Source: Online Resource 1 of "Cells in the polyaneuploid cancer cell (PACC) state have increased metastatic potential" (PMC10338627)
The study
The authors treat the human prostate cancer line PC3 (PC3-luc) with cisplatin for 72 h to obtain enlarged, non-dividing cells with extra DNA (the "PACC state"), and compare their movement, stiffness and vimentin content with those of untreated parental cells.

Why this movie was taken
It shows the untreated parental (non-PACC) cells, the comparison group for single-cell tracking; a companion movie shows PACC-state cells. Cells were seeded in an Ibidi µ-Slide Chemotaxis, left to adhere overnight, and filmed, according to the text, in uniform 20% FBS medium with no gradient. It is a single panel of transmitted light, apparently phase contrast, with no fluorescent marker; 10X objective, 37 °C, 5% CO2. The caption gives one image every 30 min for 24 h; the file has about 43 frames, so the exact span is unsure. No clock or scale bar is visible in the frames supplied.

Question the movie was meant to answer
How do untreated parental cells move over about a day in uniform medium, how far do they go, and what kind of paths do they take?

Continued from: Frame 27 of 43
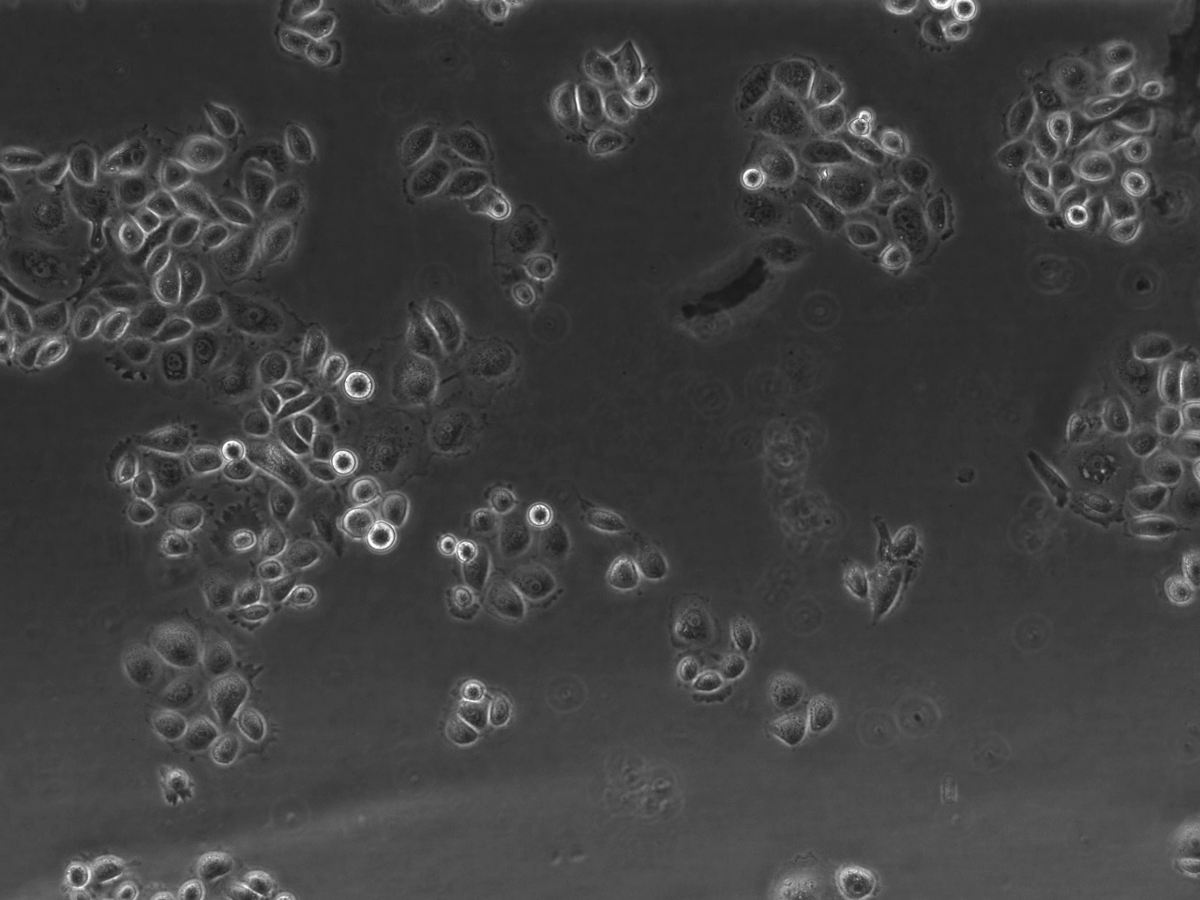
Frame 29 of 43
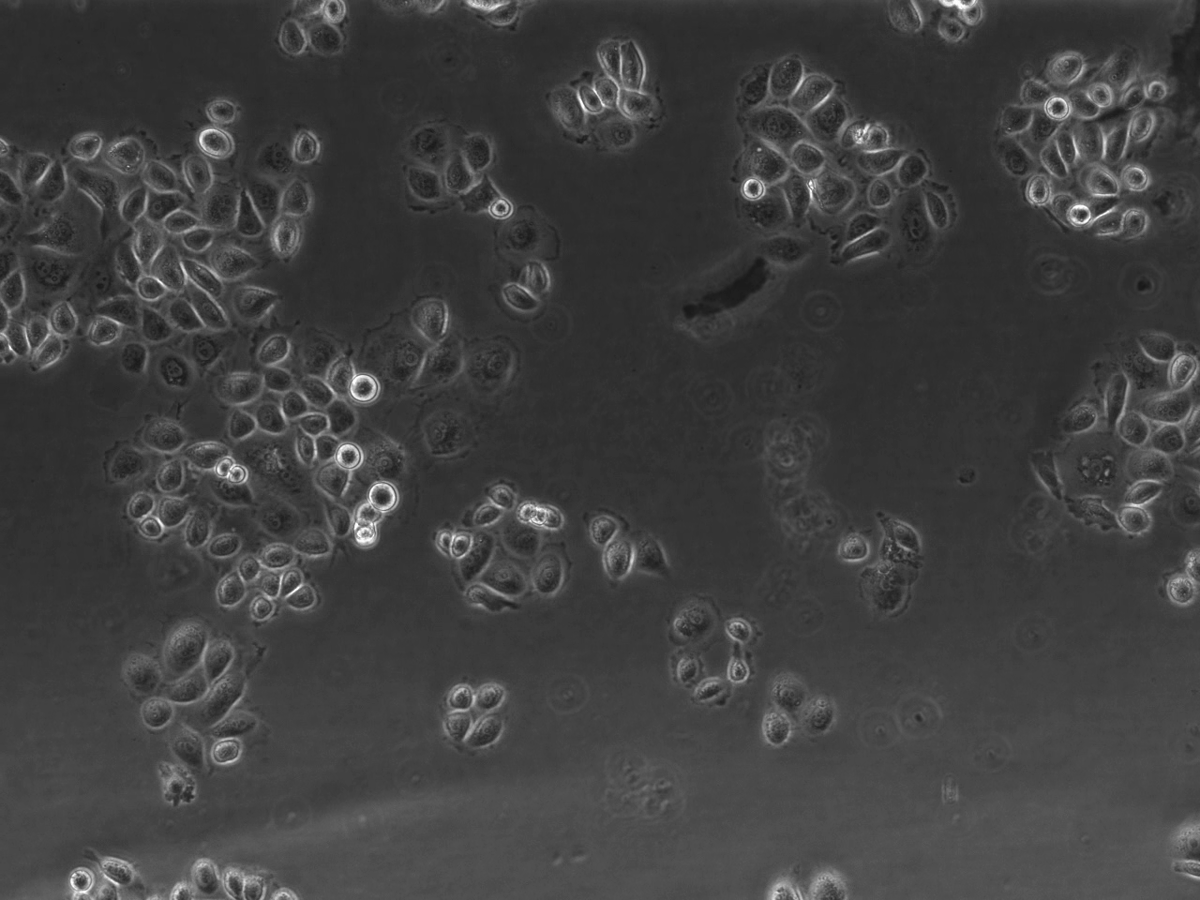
Cell-cycle state keeps setting who can move: cells entering mitosis let go and ball up while fresh daughters respread. By frame 29 one long-round colony cell splits, and on the round island below centre the waiting round cell divides while the previous pair flattens, so these waits ended in division. Two bright cells on the colony's right flank still have not split, which suggests mitotic delay, though failed adhesion is possible.

The four-cell cluster at the rim tightens rather than disperses. One member rounds up, and the older round cell apparently splits, though overlap makes this uncertain. That probably stalls the escape.

Contacts lost earlier are regained. Beside the trio's two paired cells, the stretched third cell shortens and rejoins them within one frame, and a flat cell of the broad-lamella island extends a thin lamella back toward the colony's flank. Such retraction and re-extension yields movement with little net distance. The collapsed spindle cell stays put.

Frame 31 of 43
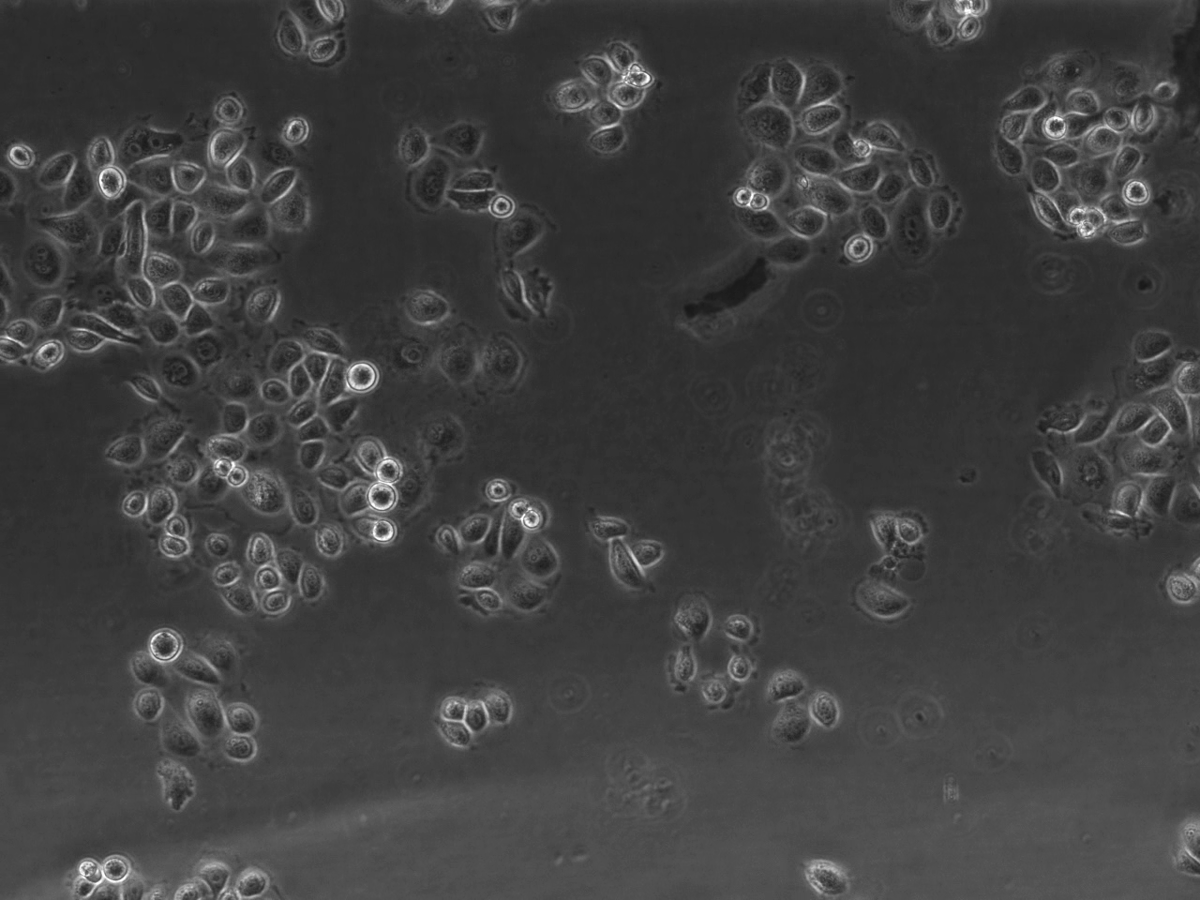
Two cells now leave the normal cycle of rounding, division and respreading. On the lower margin of the upper-right island, a cell round since about frame 23 becomes a tight group of about three bodies by frame 31, after some 4 h. This suggests a multipolar division, which extra centrosomes or polyploidy could cause, though blebbing before death is possible. In the small upper island a cell collapses within one frame into a bright, lobed body without a round stage first, which looks more like early death.

Elsewhere a round cell in the lobed island splits normally by frame 30, and a large cell in the lower-left island rounds up over two frames, probably entering mitosis. A bright left-sheet cell respreads without a visible split.

The broad-lamella island's upper cell draws clear by frame 30. The flat cell facing the colony stays where it is, its nucleus fixed while its lamella becomes so thin that only the cell centre stands out, so whether its reach toward the colony held is unclear. On the colony flank, one round cell shifts outward into the rim cluster, perhaps pushed by neighbours, so displacement need not mean crawling. The collapsed spindle cell lengthens with a smoother outline, which favours recovery.

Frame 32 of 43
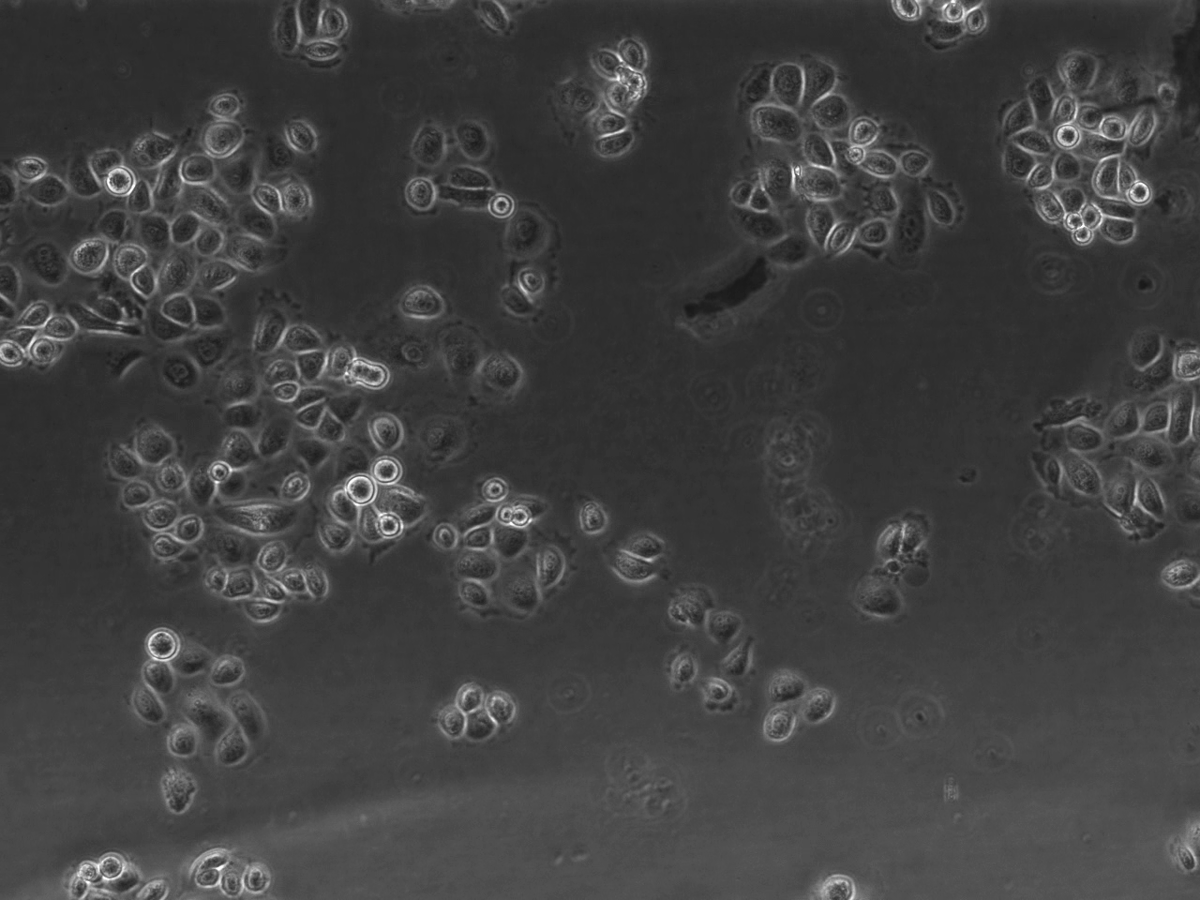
A cell on the colony's upper right flank is caught in cytokinesis: the large round cell of frame 31 is now a dumbbell with a waist, where an actomyosin ring is presumably constricting. This confirms that its rounding was mitotic. On the upper-right island the three bodies now lie as distinct spheres in a triangle, strengthening the multipolar reading, whereas the collapsed cell of the small upper island turns rough and blebbed, as dying cells do. The round cells in the rim cluster have not visibly split, nor has the one on the lower-left island.

Elsewhere, weak contacts give way again. In the trio, one cell leaves and compacts nearby while the other two stay together, reversing the earlier reunion. In the four-cell group, a lower cell contracts into a ball and opens a gap, and the broad-lamella island's upper and right-hand cells draw in further. The large granular cell stretches lengthwise along the colony's interior, changing shape more than place.

The collapsed spindle cell is compact and ragged again, so its lengthening was not sustained recovery. So many neighbours rearrange in this one step that some identities are uncertain, but the islands stay put.

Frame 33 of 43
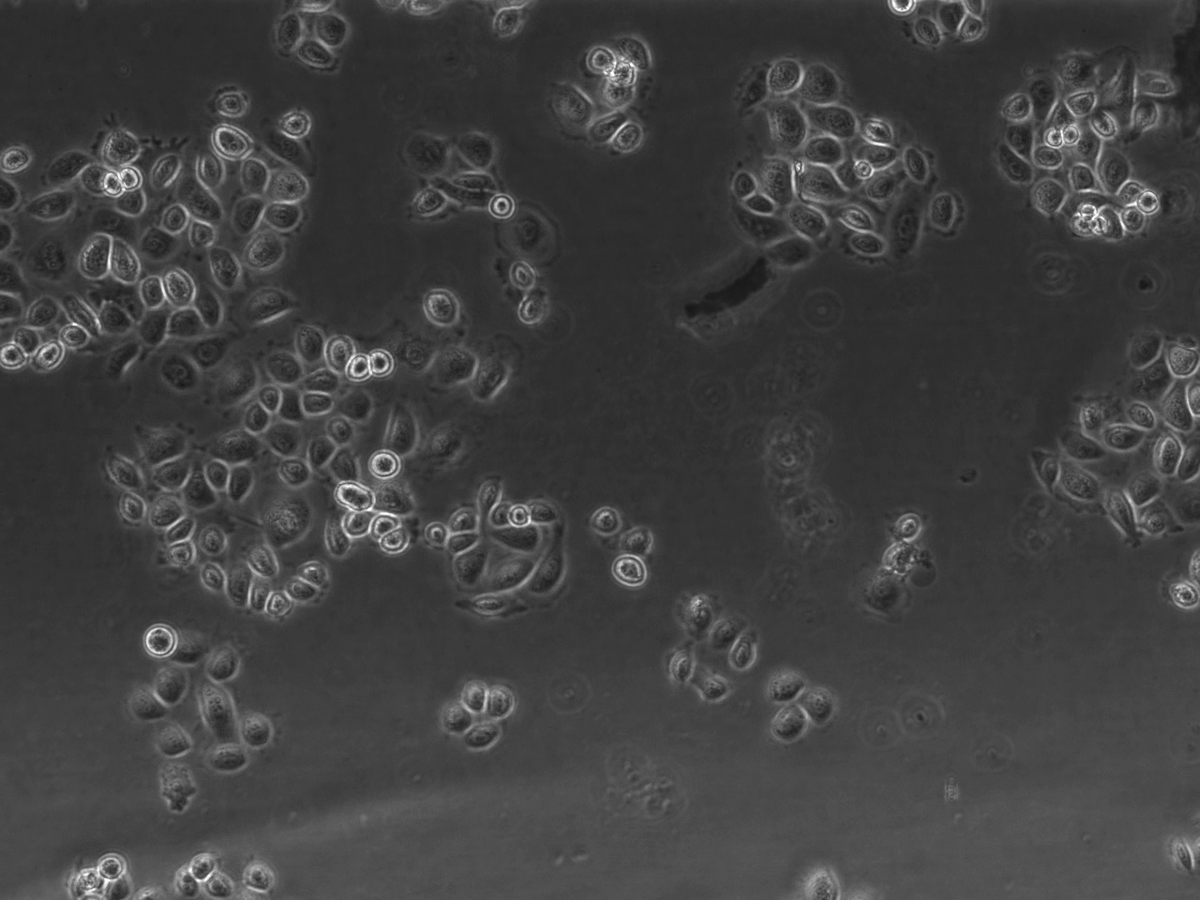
Mitosis moves forward at several sites within this one interval, and the waiting round cells of the rim cluster begin to resolve. The dumbbell on the colony's upper right flank has become two round daughters, so cytokinesis went nearly to completion, and a round cell in the upper-left sheet splits as well. In the rim cluster the largest round cell elongates, probably in anaphase, and the lower one apparently becomes a pair. This favours slow mitosis over failed adhesion for those cells, although the upper one remains round, as does the lower-left island's round cell.

Non-dividing cells keep reshaping in place. The stretched granular cell shortens and spreads broadly within the colony, probably after its end adhesions released. In the four-cell group, the balled cell respreads and closes the gap it opened. The trio's loose cell returns toward its partners while one of them rounds up, another brief, reversible excursion. The collapsed spindle cell stays ragged.

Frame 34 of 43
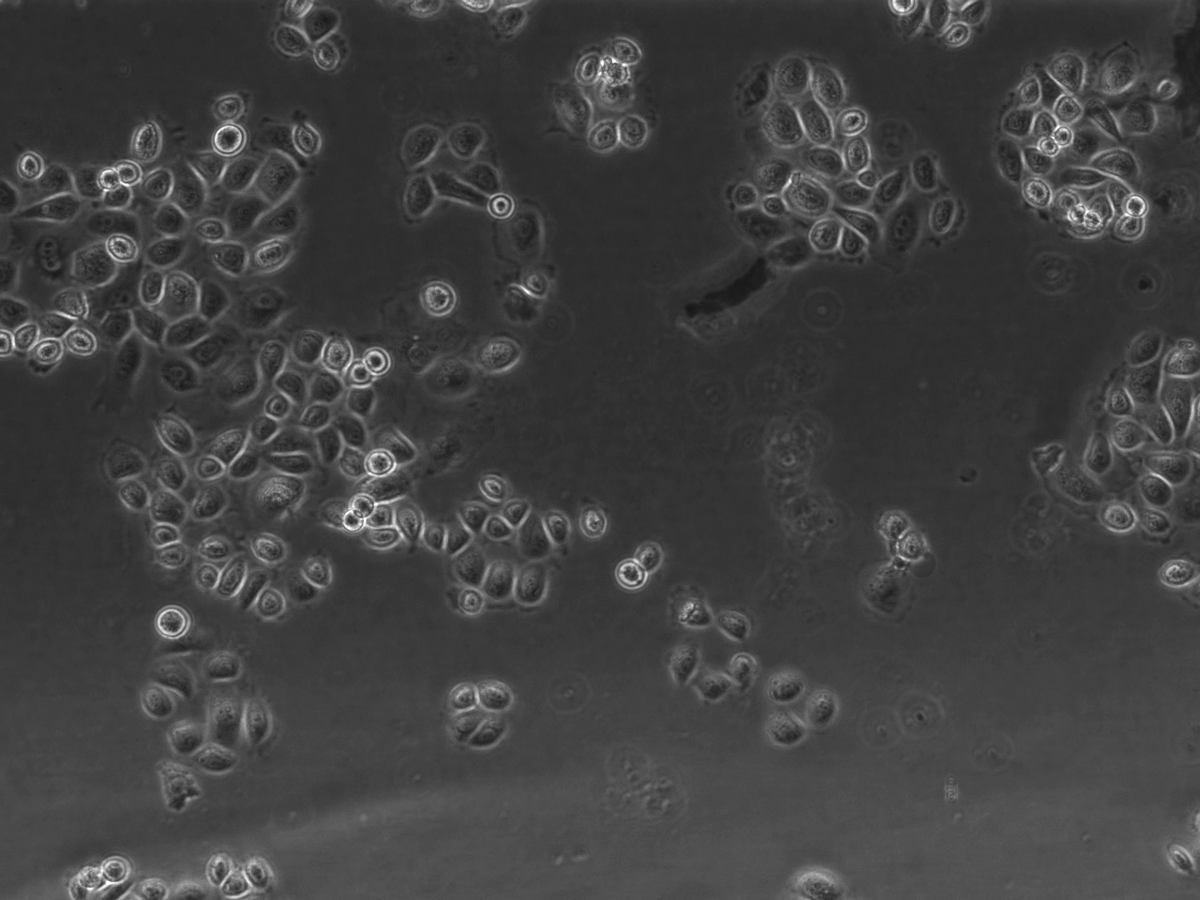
The rim cluster completes its delayed division: the elongating cell is now two bright daughters, supporting my anaphase reading, and the pair below has flattened against its neighbours, probably as focal adhesions reform. The upper round cell and the one on the lower-left island still have not split, but the latter has shifted slightly while rounded, perhaps nudged by neighbours.

More cells are letting go. A large cell at the upper-left sheet's rim changes from oval to a bright sphere, and the upper cell of the broad-lamella island, already outside, also rounds; both may be entering mitosis. On the round island below centre, the stretched crescent cells along the edge become compact bodies, so edge tension has probably relaxed. The daughters of its earlier division, which had stayed bright and round for about 2 h, now flatten among their neighbours, so respreading after division can be slow.

The trio's loose cell turns back from its partners toward that island, another reversal with little net gain. The collapsed spindle cell is unchanged.

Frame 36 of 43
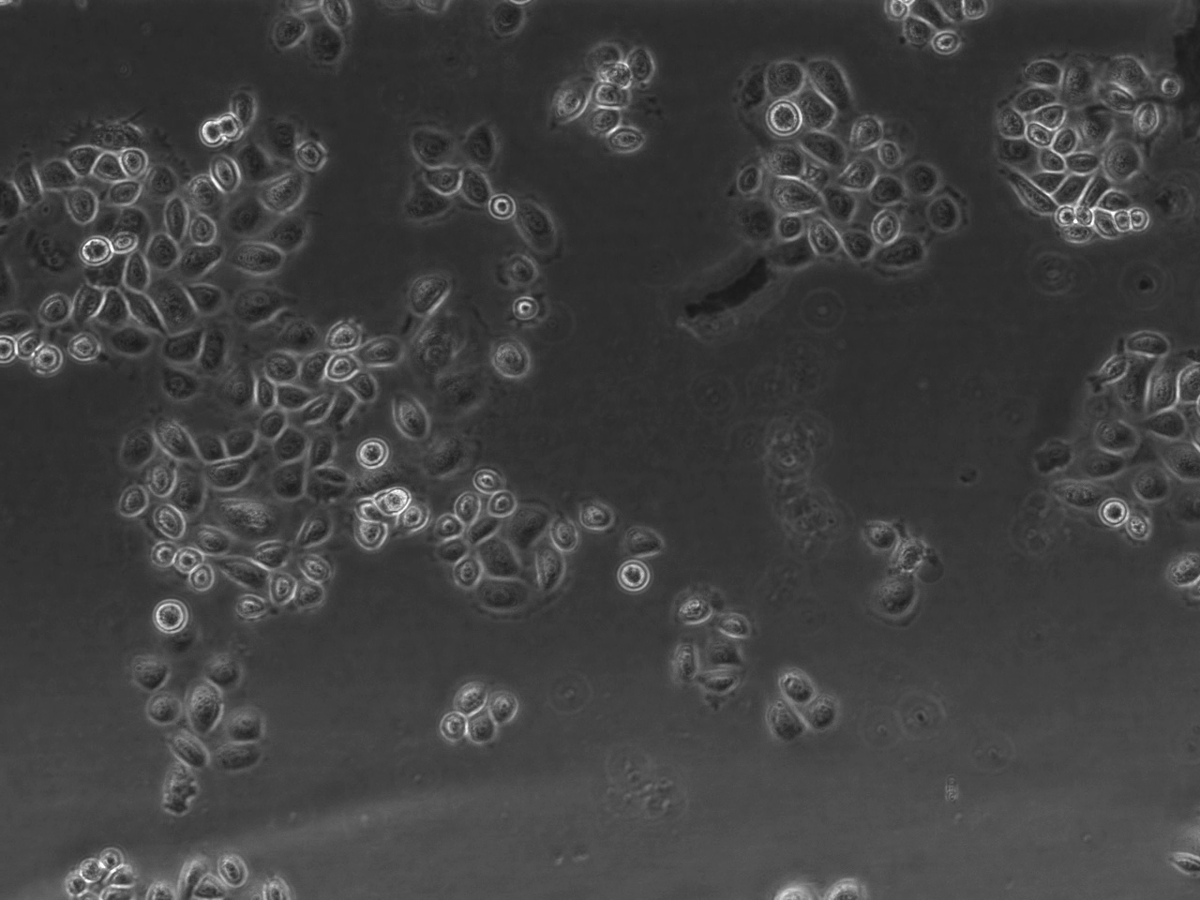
Rounding now shows its two outcomes, true division and temporary loss of spreading. The bright sphere at the upper-left sheet's rim becomes a dumbbell by frame 36, so it was mitotic, and a round cell at the lower margin of the upper-right island apparently splits too. I was wrong to suspect mitosis in the upper broad-lamella cell: it dims, elongates and respreads beside its flat neighbours with no daughters seen. A lobed-island cell becomes a sphere within one frame, probably entering mitosis, while the upper round cell beside the rim cluster and the one on the lower-left island remain undivided.

Protrusion resumes nearby. At the upper-left sheet's edge, one cell pushes a wide, spiky lamella into free space, and the round island below centre spreads a smooth lamella along its lower side. Yet links fail again: the rim cluster compacts, opening a gap to that island, and the pair below the four-cell group separates, one member balling up. Net travel stays small.

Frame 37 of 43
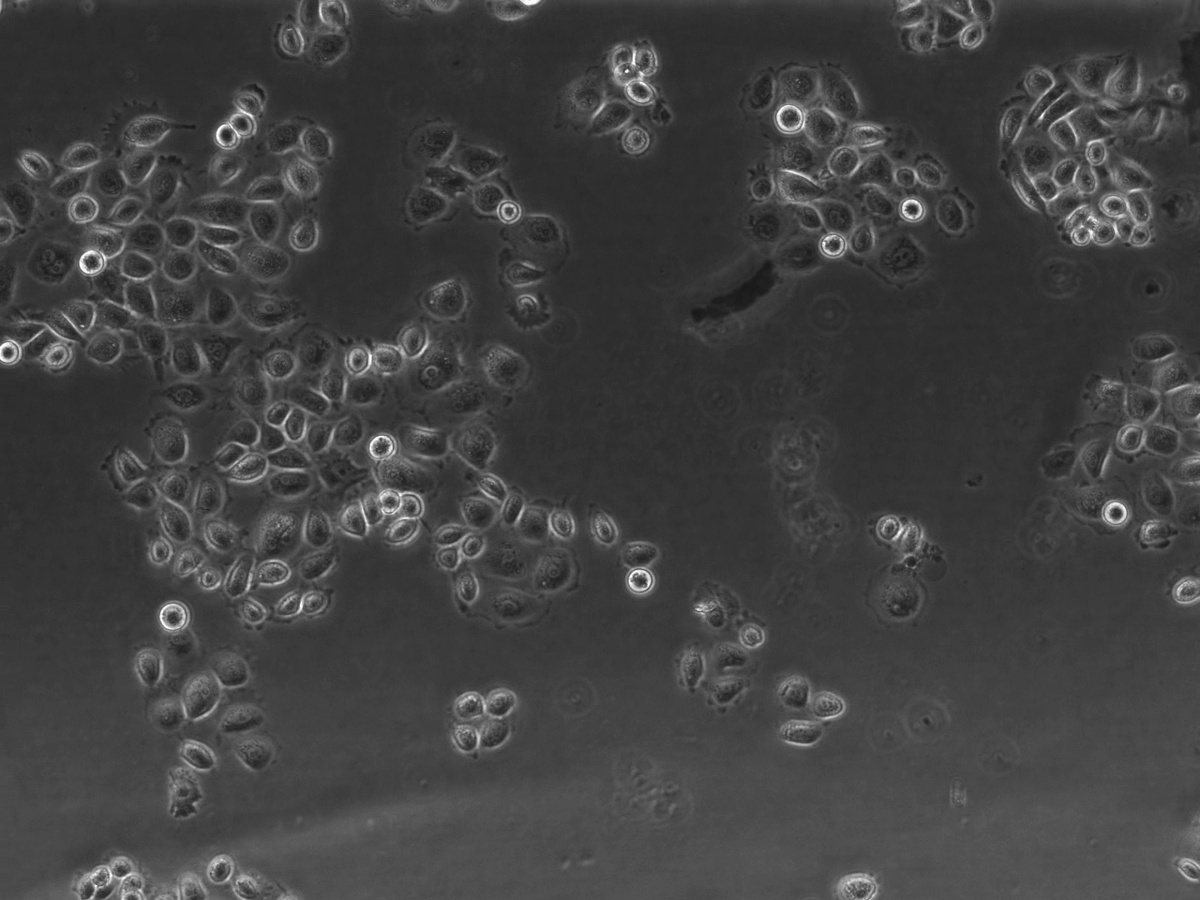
The spreading cell at the upper-left sheet's edge now polarises: its broad, spiky lamella gives way to a spindle body displaced along the sheet margin, with a thin extension toward the dividing pair and short fibres on the opposite side. These are probably retraction fibres left as myosin pulled the body away from older adhesions.

The neighbouring dumbbell becomes two round daughters. Two lobed-island cells newly round up, probably entering mitosis, beside the earlier sphere. The round cells above the rim cluster, on the lower-left island and in the trio remain undivided, so delay persists. Below the four-cell group, the balled cell respreads with a jagged margin and no daughters, a temporary loss of spreading.

Colony cells now meet the broad-lamella island again through a short row, while its outer cells flatten. In the left sheet, a large flat cell shows several nucleus-like profiles, consistent with spontaneous polyploidy, though they could be nucleoli.

